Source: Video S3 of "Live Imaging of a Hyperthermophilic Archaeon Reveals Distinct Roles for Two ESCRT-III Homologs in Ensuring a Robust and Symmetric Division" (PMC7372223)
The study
The authors built a heated microscope chamber (the "Sulfoscope") to film living Sulfolobus acidocaldarius, and use it to study cell division and two related ESCRT-III proteins of the division ring, CdvB1 and CdvB2.

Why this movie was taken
It compares whole fields of cells of three strains, side by side: MW001 (left, the background strain used as control), ΔcdvB1 (middle, cdvB1 deleted) and ΔcdvB2 (right, cdvB2 deleted). Cells are held under a soft, preheated Gelrite pad, at about 75°C. The single grey channel is most likely the membrane dye Nile Red, which the methods say was used alone for measuring divisions; the caption does not name the dye. DNA is not shown. Widefield fluorescence, 60x air objective with 1.5x extra magnification. The printed clock runs from 0 to 51 min over 52 frames, so about 1 min per frame. Scale bar 1 µm. Yellow circles and red arrows were added by the authors to mark cells of interest.

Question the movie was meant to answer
How do cells look and divide in each strain, and do the deletion strains differ from the control or from each other?

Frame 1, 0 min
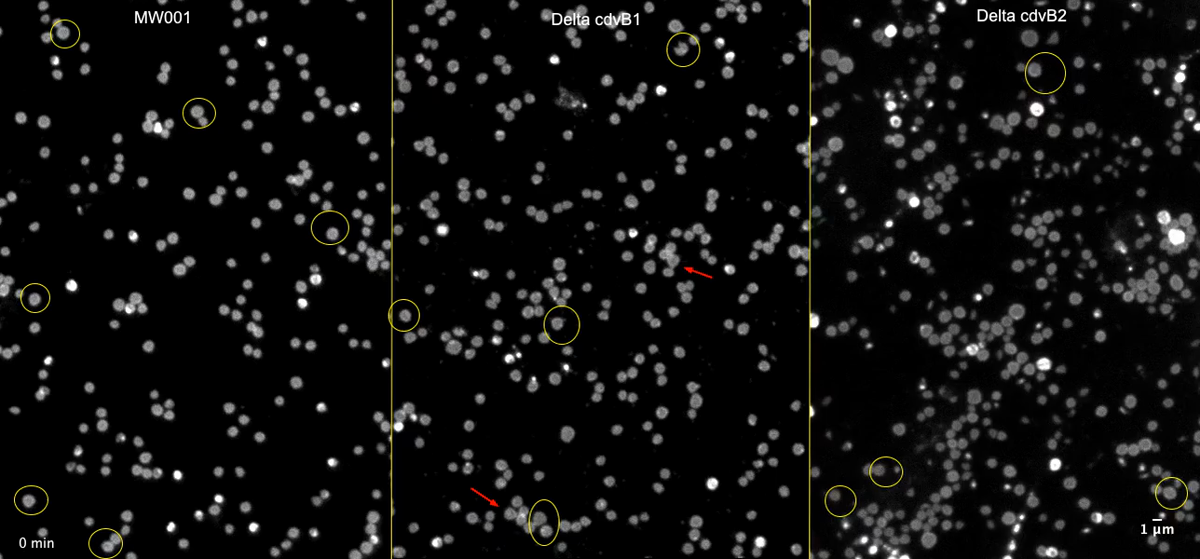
Sulfolobus acidocaldarius is a roughly spherical archaeon bounded by a single membrane, mostly of tetraether lipids, under a protein S-layer. It has no FtsZ; from other work, CdvA and CdvB position a division ring at mid-cell, the proteasome then removes CdvB, and the remaining CdvB1 and CdvB2 constrict and cut the membrane, with the ATPase Vps4 disassembling the polymer. Deleting each gene asks whether these two related proteins do the same job or separate ones in placing, constricting or cutting the neck.

At this first time point the membrane signal, probably Nile Red, shows mostly round cells a little over 1 µm wide. MW001 cells are fairly uniform, as expected if each division halves the cell, and ΔcdvB1 cells look broadly similar. The uppermost marked ΔcdvB1 cell is already notched on one side, probably a division caught part way. The ΔcdvB2 population is more mixed: enlarged cells lie among normal ones and many small, dim, often irregular bodies. That spread suggests earlier divisions were unequal or failed, but some small bodies could be debris or out-of-focus cells, and without a DNA label I cannot tell which carry a genome. The very bright cells in all three strains may be damaged or dead, taking up extra dye. Touching pairs could be new sisters or just neighbours, so only division over time will separate these possibilities.

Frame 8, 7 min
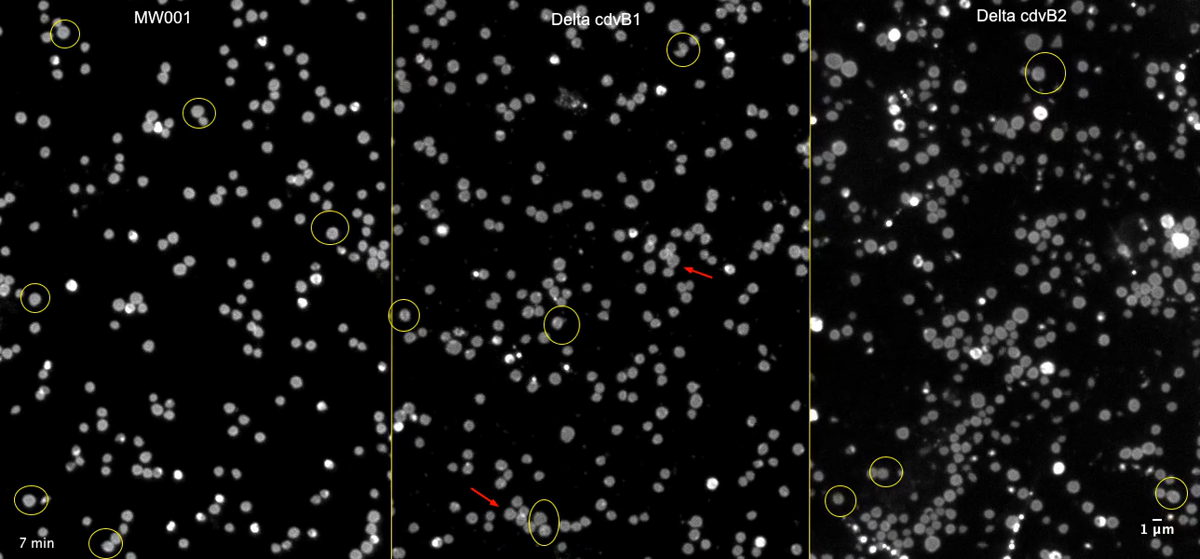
No marked cell begins a new furrow in the first seven minutes, in any strain, so these cells are still in the stage before constriction. That stage would include ring assembly and the removal of CdvB, but the membrane signal reports neither. The marked MW001 cell nearest the lower edge touches a neighbour from the start and stays undivided, so this pair are neighbours rather than new sisters. A small bright body drifts up beside the next marked MW001 cell at about 5 min, but that cell also remains a single round body.

The uppermost marked ΔcdvB1 cell keeps its notch without deepening or closing it. A division that pauses like this would fit a weaker ring without CdvB1, although one cell cannot show that. Most ΔcdvB2 cells stay put and keep their size, while many of the small bodies among them shift from minute to minute. These are loosely held under the pad, and their movement is probably passive. Seven minutes without a new furrow is too short to read as a defect, because only a small fraction of cells divides at any time.

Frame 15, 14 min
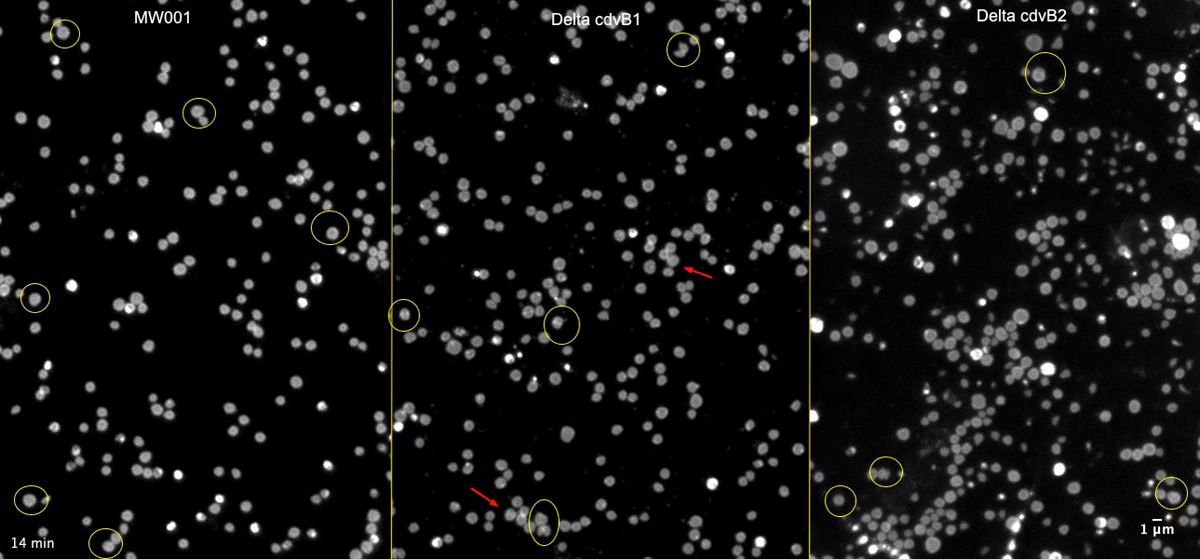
The mutants begin to furrow in this interval, while the marked MW001 cells all stay round. In ΔcdvB1, the lower of the two touching cells marked at the lower edge gains a notch on one side at about 9 to 10 min. In ΔcdvB2, one marked cell of the lower group, the one with neighbours on both sides, begins to show a cleft by about 13 min, and an unmarked cell near mid-field dents at 13 to 14 min. Neither protein alone is therefore indispensable for starting constriction; the remaining paralogue, or other ESCRT-III proteins, probably drives it.

Two other marked ΔcdvB1 cells, beside the control field and at mid-field, shrink in outline by roughly a tenth and brighten while staying round. They may be drawing up into a taller, tenser shape before furrowing, though a focus shift in those cells could look similar. The uppermost marked ΔcdvB1 cell stays notched and unchanged. Between the ΔcdvB2 cells the small bodies keep shifting and turning within the same patches, which fits passive jostling in pockets of liquid under the pad.

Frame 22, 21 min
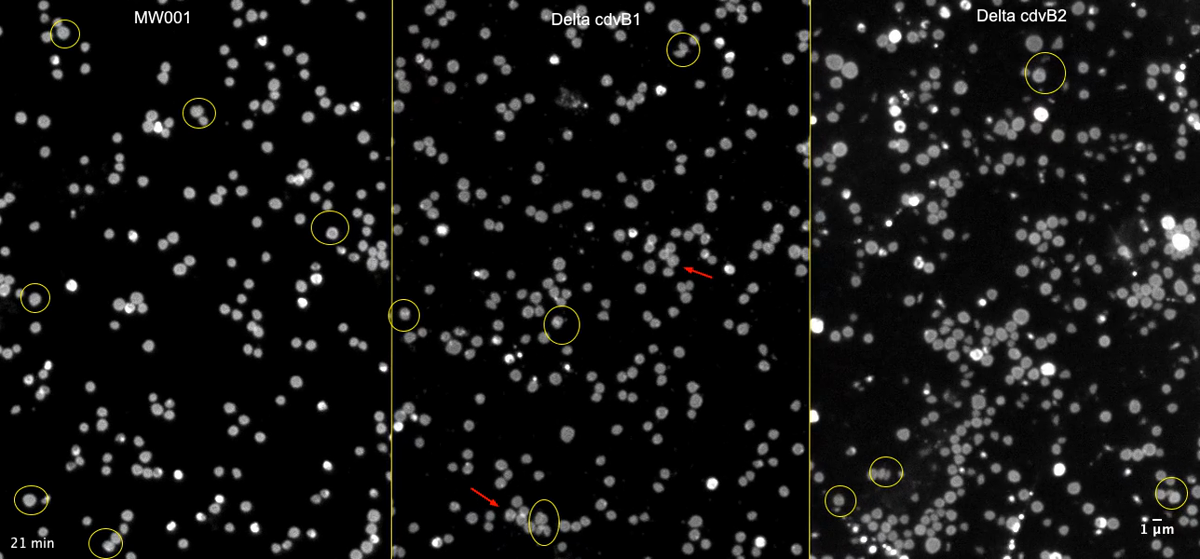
Division advances in both mutants, and in ΔcdvB2 it takes two different forms. An unmarked ΔcdvB2 cell near mid-field goes from notched to two lobes by about 18 min, and at 21 min the lobes swing into a new position as two similar-sized daughters. The sudden swing suggests the last connection gave way and released stored stress; related jumps at separation are reported in wild-type cells (PMC8383144). The marked ΔcdvB2 cell with neighbours on both sides also becomes two-lobed, by about 20 min.

The marked ΔcdvB2 cell at the outer edge behaves differently. From about 18 min a small, dim part emerges from one side while the main body stays large and round, so this cut is well off centre. A ring placed away from mid-cell would produce this, but no ring is labelled.

In ΔcdvB1, the notch of the lower-edge cell deepens to a V, slowly and from one side. The marked MW001 cells remain round, except for a possible shallow dent in one high in the field at 21 min. This quiet in the control is chance timing, since a few marked cells cannot give a division rate.

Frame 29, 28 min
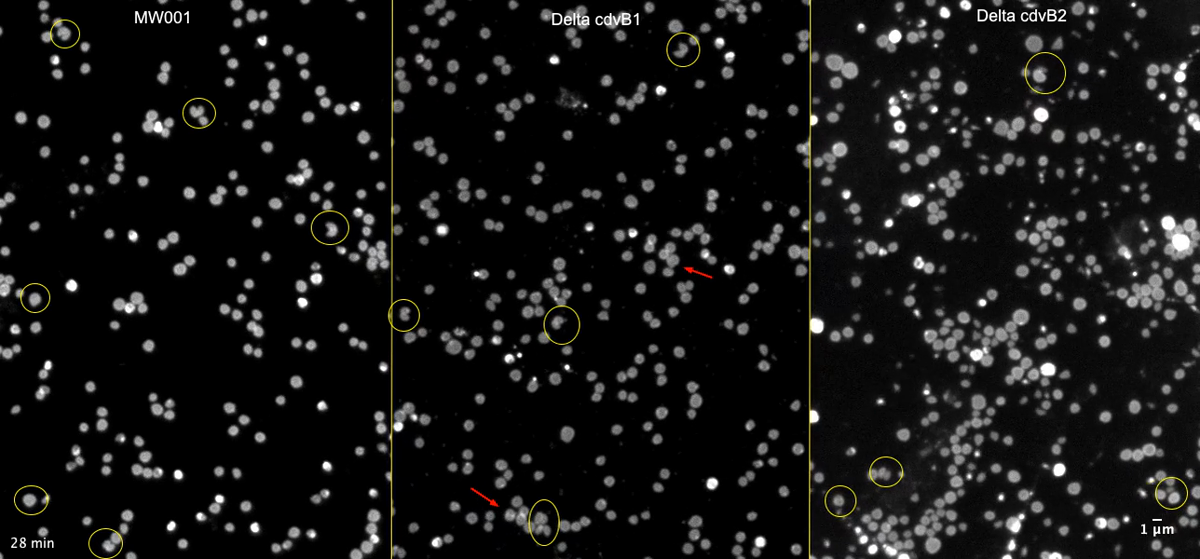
MW001 cells now begin to furrow, so division is under way in all three strains. The second-highest marked MW001 cell gains a dent at 21 to 22 min and is a clear V by 28 min. The marked cell nearest the ΔcdvB1 field first shrinks in outline by about a tenth and brightens, gains a notch at 25 to 26 min and is a deep V at 28 min. The uppermost marked MW001 cell is notched from about 27 min. Most of these furrows cut in visibly from one side. One-sided ingression is also reported in about 20% of wild-type divisions seen at higher resolution (PMC8383144).

In ΔcdvB1, the marked cells beside the control field and at mid-field gain notches at about 24 min, and the earlier lower-edge cell is two-lobed by 26 min. The upper arrowed ΔcdvB1 cell brightens and shows at most a faint dent between 22 and 26 min that is gone by 28 min, perhaps an attempt that failed.

In ΔcdvB2, the outer-edge marked cell has released its small, dim part by 23 min, leaving a large round body: an unequal division. The uppermost marked cell starts to push out a similar dim part at about 26 min. Without CdvB2, constriction still works but its position is unreliable.

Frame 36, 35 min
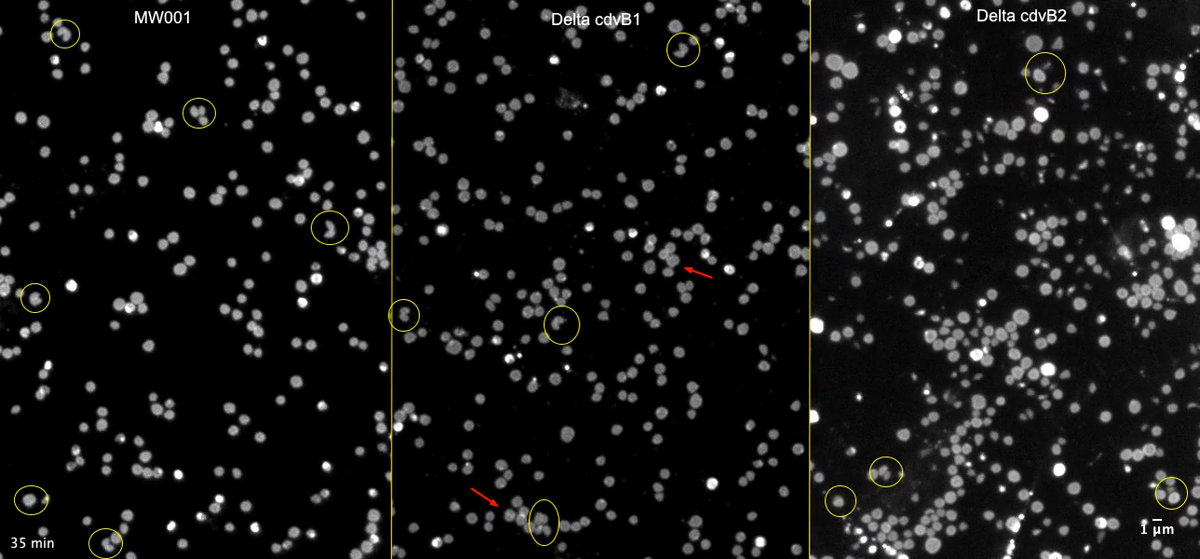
A ΔcdvB2 cell completes a clearly unequal division. The dim part emerging from the uppermost marked cell comes free at 32 min and drifts off among the other small bodies. It covers about 0.4 µm² beside a remaining cell of about 1.3 µm², roughly a threefold difference. At least some of the small bodies in this strain are therefore born by off-centre division, and their mothers stay large, which together would widen the size range. Its dimness fits a thin body holding little membrane and cytoplasm; whether it has a genome is not shown. The lower-group ΔcdvB2 cell that furrowed earlier snaps at 29 min into two daughters of more comparable size, so not every cut is misplaced.

In MW001, the V-shaped cells high in the field and nearest the ΔcdvB1 field open into two lobes by about 34 min. The marked cell at the lower edge divides too, from a slit near 30 min to two lobes at 35 min, and the one at mid-height on the outer edge gains a notch at 31 to 32 min. Constriction in the control therefore takes several minutes, not one.

The notched ΔcdvB1 cells beside the control field and at mid-field become C-shaped but stay joined. From other work, cells without CdvB1 take longer to divide (PMC10017037).

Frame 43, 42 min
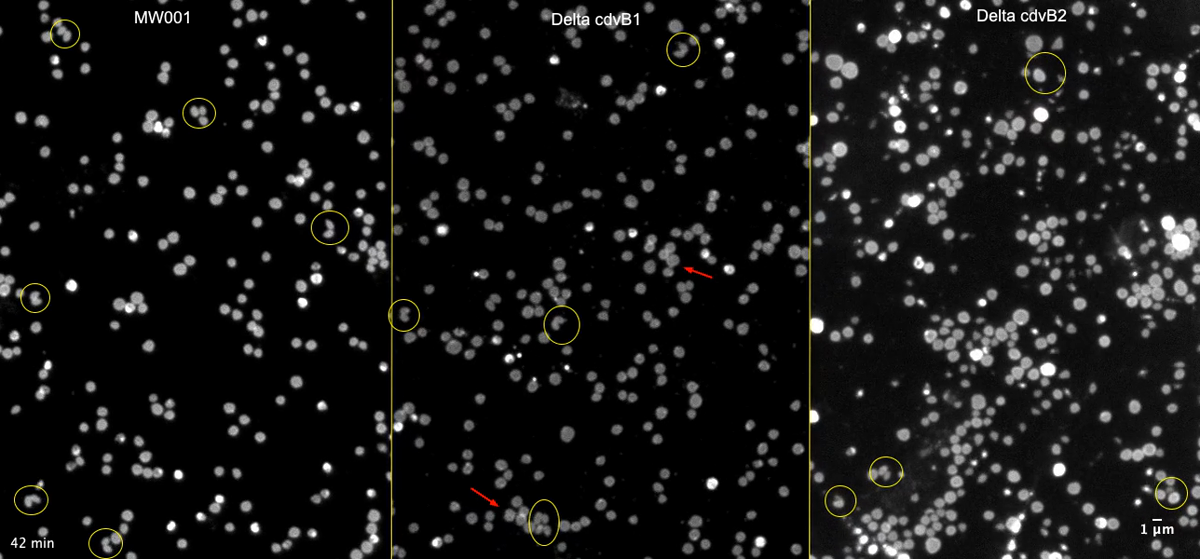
Furrowing continues in every strain. The marked MW001 cell at the outer edge, next to the lower-edge pair of new sisters, gains a notch at about 37 min and is a deep V by 40 to 41 min, with its lobes still joined. Its neighbour up the outer edge, notched since about 32 min, is only part way through at 42 min, and an unmarked control cell higher on that edge begins to dent at 41 to 42 min. The earlier MW001 cells now show two rounder daughters. A control cell thus takes around 8 to 14 minutes from first dent to two lobes, close to the roughly 11 minutes expected for a 1.25 µm ring closing at 0.11 µm per minute (PMC10017037).

In ΔcdvB1, the upper of the two touching cells marked at the lower edge gains a notch at about 36 min and is two-lobed by 42 min, so full-depth furrowing works without CdvB1. The cells beside the control field and at mid-field stay C-shaped and joined.

In ΔcdvB2, the marked cell nearest the ΔcdvB1 field, round until about 35 min, splits off centre from 37 to 38 min: a small dim part forms on one side of a bright, larger body. This is the third unequal cut among the four marked cells, which makes a placement fault more likely than chance.

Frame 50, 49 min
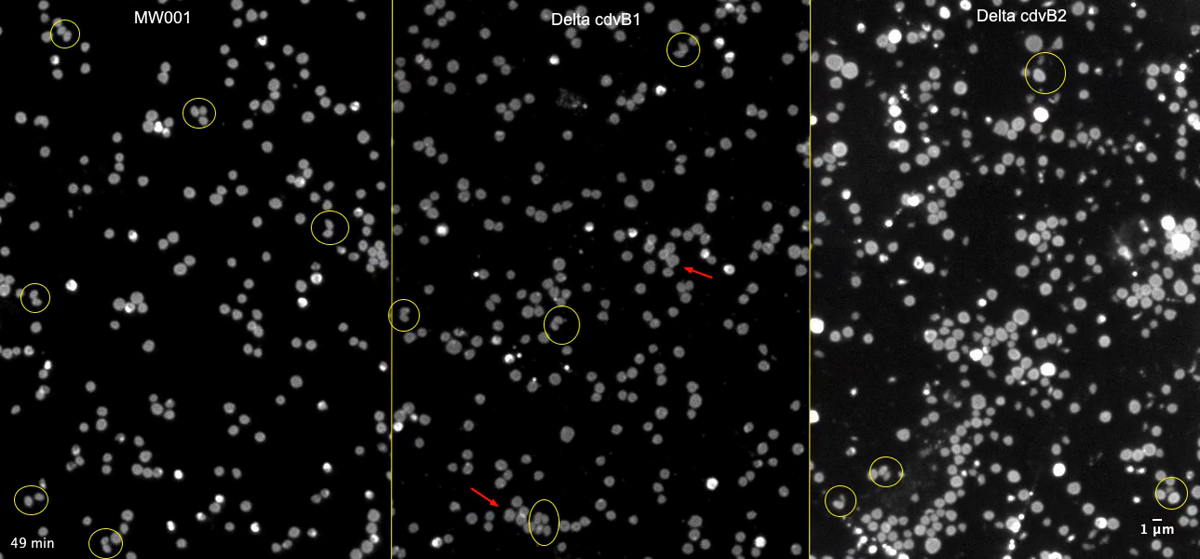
A MW001 cell finishes dividing in a single step. The marked cell that furrowed from about 37 min, beside the lower-edge sisters, is still joined at 44 min and has two separate oval daughters with a clear gap at 45 min. The abrupt move suggests the last membrane connection was cut and stress at the furrow was released, as proposed for the spring-like separation seen in wild-type cells (PMC8383144). The marked cell above it on the outer edge reaches two lobes by about 46 min, and the unmarked cell higher on that edge deepens to a V.

The two lower-edge ΔcdvB1 cells are now four touching lobes, so constriction runs nearly to the end without CdvB1. The cells beside the control field and at mid-field stay two-lobed but joined more than twenty minutes after notching, and the uppermost one has stayed notched since the start. These look like slow or stalled divisions, as expected if CdvB1 helps the ring to finish.

In ΔcdvB2, the small dim part on the marked cell nearest the ΔcdvB1 field lengthens along the larger body but does not clearly come free. The other large and small cells keep their sizes while small bodies jostle between them.

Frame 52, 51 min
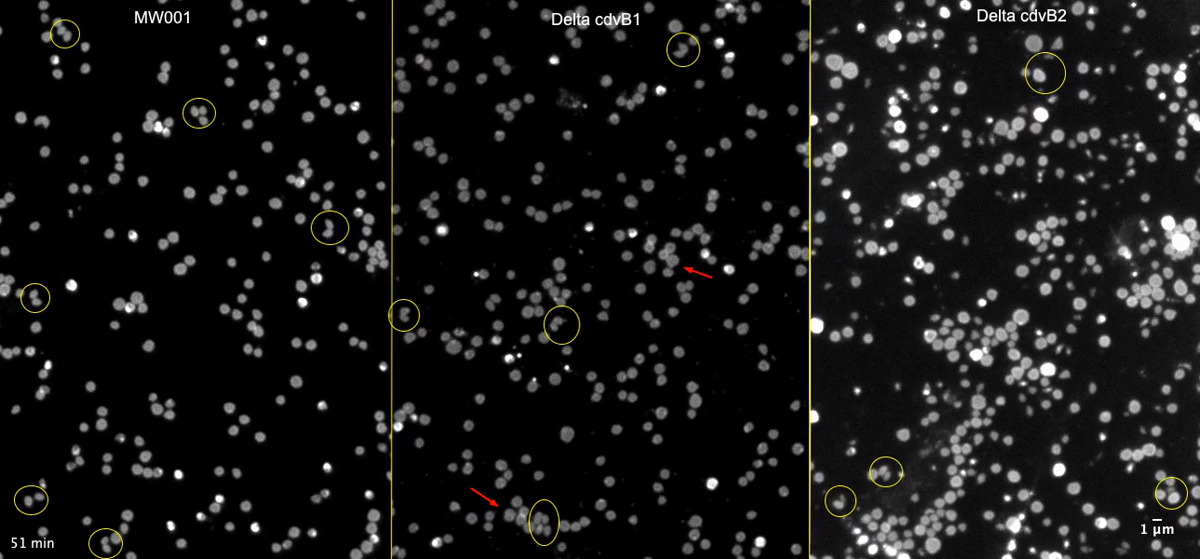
No strain starts or completes a visible new division in these last two minutes, so the film ends with each strain's outcomes side by side. All six marked MW001 cells are now pairs of daughters of similar size, their areas within about a quarter of each other, as expected from a central cut. One unmarked control cell on the outer edge is still a deep V.

The ΔcdvB1 cells beside the control field and at mid-field remain two-lobed and joined, and the uppermost one is still only notched. The arrowed ΔcdvB1 cells end as single round bodies. The lower one had slowly shrunk in outline by about 15% and brightened until near 27 min, and has since returned almost to its starting size. Marked ΔcdvB1 cells went through a similar change before furrowing, so it probably prepared to divide and relaxed again, although no clear furrow was seen in it.

In ΔcdvB2, three of the four marked cells have split unevenly into a large body and a small dim one, the last still apparently attached. CdvB2 therefore seems to keep the cut central, while CdvB1 probably makes completion faster and more reliable. The number of cells is too small for failure rates, and the ring itself is never seen.

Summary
*S. acidocaldarius* divides without FtsZ. From other work, a CdvB-containing ring marks mid-cell, the proteasome removes CdvB, and the remaining CdvB1 and CdvB2 constrict and cut the membrane. The membrane signal here shows only the change in shape. All six marked MW001 cells divide, with first dents at about 21, 25, 27, 30, 32 and 37 min. Each takes around 8 to 14 min from first dent to two lobes, and one then springs apart between 44 and 45 min. This fits a control constriction rate of 0.11 µm per minute (PMC10017037), though another wild-type study found about 2 min (PMC8383144).

In ΔcdvB1, four marked cells furrow, from about 9, 24, 24 and 36 min. Two of these reach clear lobes, two stay joined for over twenty minutes, and a fifth is notched throughout. In ΔcdvB2, three of four marked cells pinch off a small dim part (about 18 to 23, 26 to 32, and from 37 min); the fourth and one unmarked cell split more evenly. Most unmarked cells in all strains show no clear change.

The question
The movie answers this largely by example. Cells of all three strains furrow, so neither CdvB1 nor CdvB2 alone is essential for constriction. MW001 daughters are of similar size (areas within about a quarter). ΔcdvB1 resembles the control in size and cuts centrally, but some cells stall. Its arrowed cells never divide: the lower one shrinks in outline and relaxes again, while clearer furrows that form and regress appear in the study's companion close-ups of this strain. ΔcdvB2 differs most: it has a broad size range from 0 min and divides off centre, with a roughly threefold area difference between daughters in two cells. CdvB2 therefore seems needed to keep the cut central and CdvB1 to make it reliable. The movie shows neither the ring nor DNA, and too few events for rates.

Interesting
1. Most MW001 and ΔcdvB1 furrows cut in visibly from one side, leaving daughters hinged in a V or C shape (24 to 48 min). One-sided ingression is reported in about 20% of wild-type divisions (PMC8383144). The ring might close unevenly, or the pad or S-layer might hold one side. I am confident of the shape and unsure of the cause. Three-dimensional imaging of membrane, S-layer and ring together would test it.

2. Small bodies between ΔcdvB2 cells move while the larger cells stay put. At least one is seen being born by an unequal division (32 min), so many may be minicells. Ordinary extracellular vesicles are unlikely, because deleting CdvB2 abolishes them (PMC10017037); lysis fragments remain possible. DNA labelling would show which carry a genome.

3. Several cells shrink in outline by 10 to 20% and brighten over several minutes before the furrow appears (for example MW001 at 20 to 25 min), while undivided cells change area by only about 3% in 51 min. Dividing cells may draw up into a taller shape as tension rises. I am fairly sure of the change and unsure of the cause. Filming height together with the ring would test it.

4. Undivided ΔcdvB2 cells brighten by about 40% while the other strains dim slightly. Their membranes may take up more dye, but focus, dye supply or display could also explain it. My confidence is low. Imaging all strains in one chamber would test it.

